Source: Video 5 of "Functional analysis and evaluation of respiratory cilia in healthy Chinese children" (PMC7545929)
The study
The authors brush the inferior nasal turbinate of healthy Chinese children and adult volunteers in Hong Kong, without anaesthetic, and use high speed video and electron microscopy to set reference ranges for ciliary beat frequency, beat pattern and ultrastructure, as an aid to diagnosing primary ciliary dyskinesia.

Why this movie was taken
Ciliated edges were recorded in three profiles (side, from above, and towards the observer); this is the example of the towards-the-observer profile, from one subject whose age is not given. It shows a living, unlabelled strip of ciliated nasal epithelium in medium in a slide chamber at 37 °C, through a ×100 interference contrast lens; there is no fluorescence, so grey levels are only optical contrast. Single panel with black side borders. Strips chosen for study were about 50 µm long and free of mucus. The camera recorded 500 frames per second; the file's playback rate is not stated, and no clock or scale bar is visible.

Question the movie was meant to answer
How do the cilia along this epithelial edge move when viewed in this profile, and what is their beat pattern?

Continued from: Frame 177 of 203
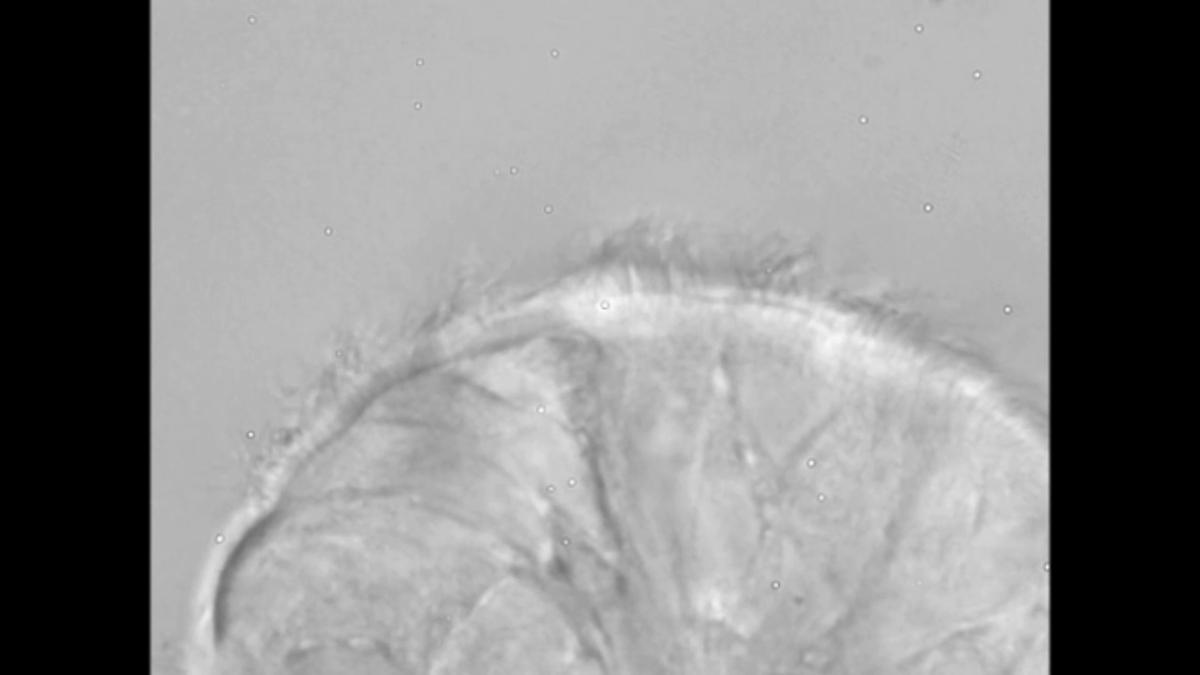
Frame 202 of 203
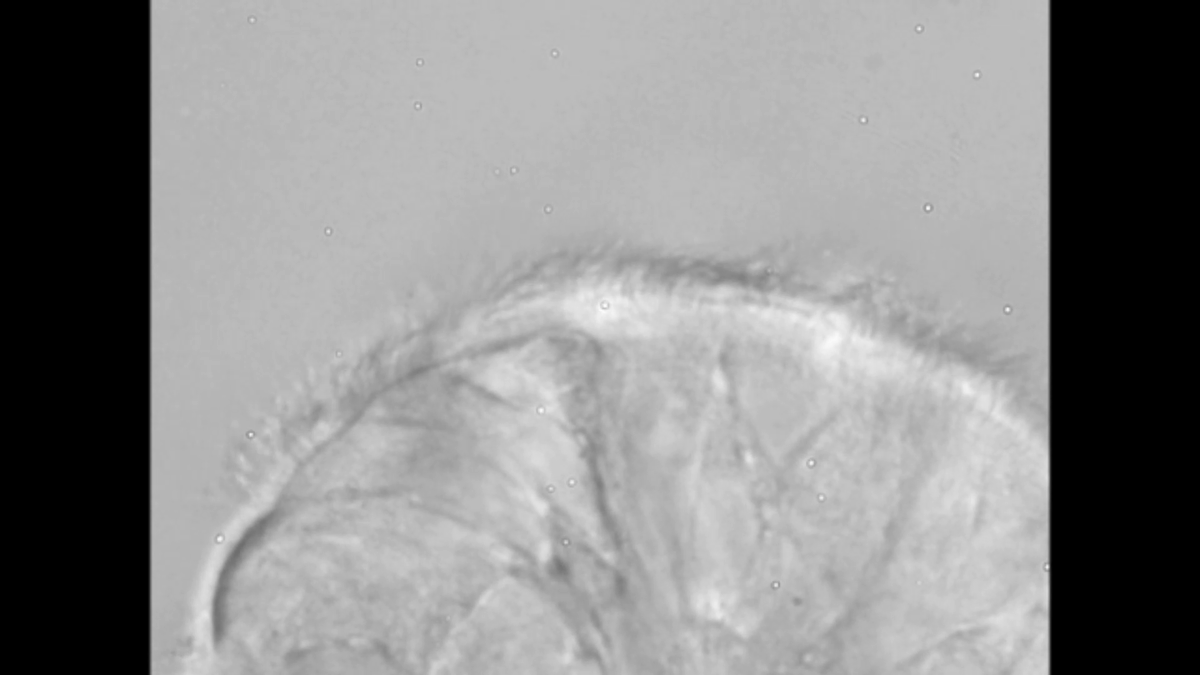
The epithelium is still beating at the end of the recording, and its cells hold their shape. The bare left flank is unchanged, and the ciliated regions differ from the previous view. The crown's raised tuft finished its sweep toward the left shoulder and now lies as a low mat, for the fifth time in the movie.

Over the last few frames, upper-shoulder cilia went from curled tips to splayed shafts, then faded into a low, slanted fringe. As they sank, shafts nearer the crown lengthened into sweeping curves, and the lower shoulder's dark dots and hooks gave way to pale, outstretched shafts. Dynein activity is therefore probably at different stages of the bending cycle in neighbouring groups, although passage through focus also shapes what is visible.

Across the movie, the cilia show regular, repeated beating with local phase offsets and no visibly static stretch. The crown repeats every 33 or so distinct images and the cilia beyond the bare flank every 35 or so, about 14–15 Hz if those images are consecutive 2 ms exposures. A metachronal wave remains unproven, and this profile cannot establish normal stroke amplitude.

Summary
Multiciliated nasal cells drive mucus with cilia whose dynein motors slide microtubule doublets past one another, and structural links turn that sliding into bending. Here the cilia beat along the whole visible ciliated edge throughout. The cells beneath kept their shape and only rocked slightly, most clearly around frame 160. A stretch of the left flank stayed bare between two beating stretches.

About one frame in five repeats the one before, so the 203 frames hold about 162 distinct images. The crown cilia stand tallest near frames 15, 56, 97, 138 and 176, about 33 distinct images apart. Cilia beyond the bare flank peak near frames 23, 68, 111 and 156, about 35 images apart, and the left shoulder best matches itself after about 36. If distinct images are consecutive 2 ms exposures, which is not confirmed, the beat lasts 66–72 ms, or 14–15 Hz, and the movie holds four to five beats in about 0.32 s. Sustained activity is shown only over that span.

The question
Partly answered. In this profile the cilia alternate between extended, bent and low postures with no visibly static stretch. At the crown the pattern is clear and repeats: the shafts rise, their extended tips sweep along the edge toward the left shoulder for about half the beat, then they sink, and the shafts near the surface move back the other way. The left shoulder shows a weaker version. This is probably the power and recovery stroke seen obliquely, but much of the motion is along the line of sight, so the assignment is a guess and amplitude cannot be measured.

Neighbouring groups differ in phase: near frame 202, upper-shoulder cilia sank as those nearer the crown lengthened. No travelling wave could be followed consistently from beat to beat.

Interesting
First, the crown sweeps sideways in a view meant to look along the beat. Work cited for human respiratory cilia describes a stroke and return within one plane, without a sideways recovery sweep (PMC3555703). The crown may simply be turned relative to the observer, or its stroke may have a circular component. Confidence is high for the sweep and low for its cause; viewing the same cells from above would decide.

Second, the crown seems to beat slightly faster than the cilia beyond the bare flank, whose lag behind it grows from about 8 to 18 frames over four beats. Distant groups may therefore not be locked together, as expected if coupling is local. Confidence is low to moderate with so few beats; a longer recording with verified timing would test it.

Third, the bare stretch shows no ciliary motion although cilia beat on both sides. That position favours a non-ciliated or secretory cell, or local loss in brushing, over a ciliated edge that ends there; cilia outside the focal plane remain possible. Focusing through the strip, then staining for acetylated tubulin, basal bodies and secretory-cell markers, would separate these.

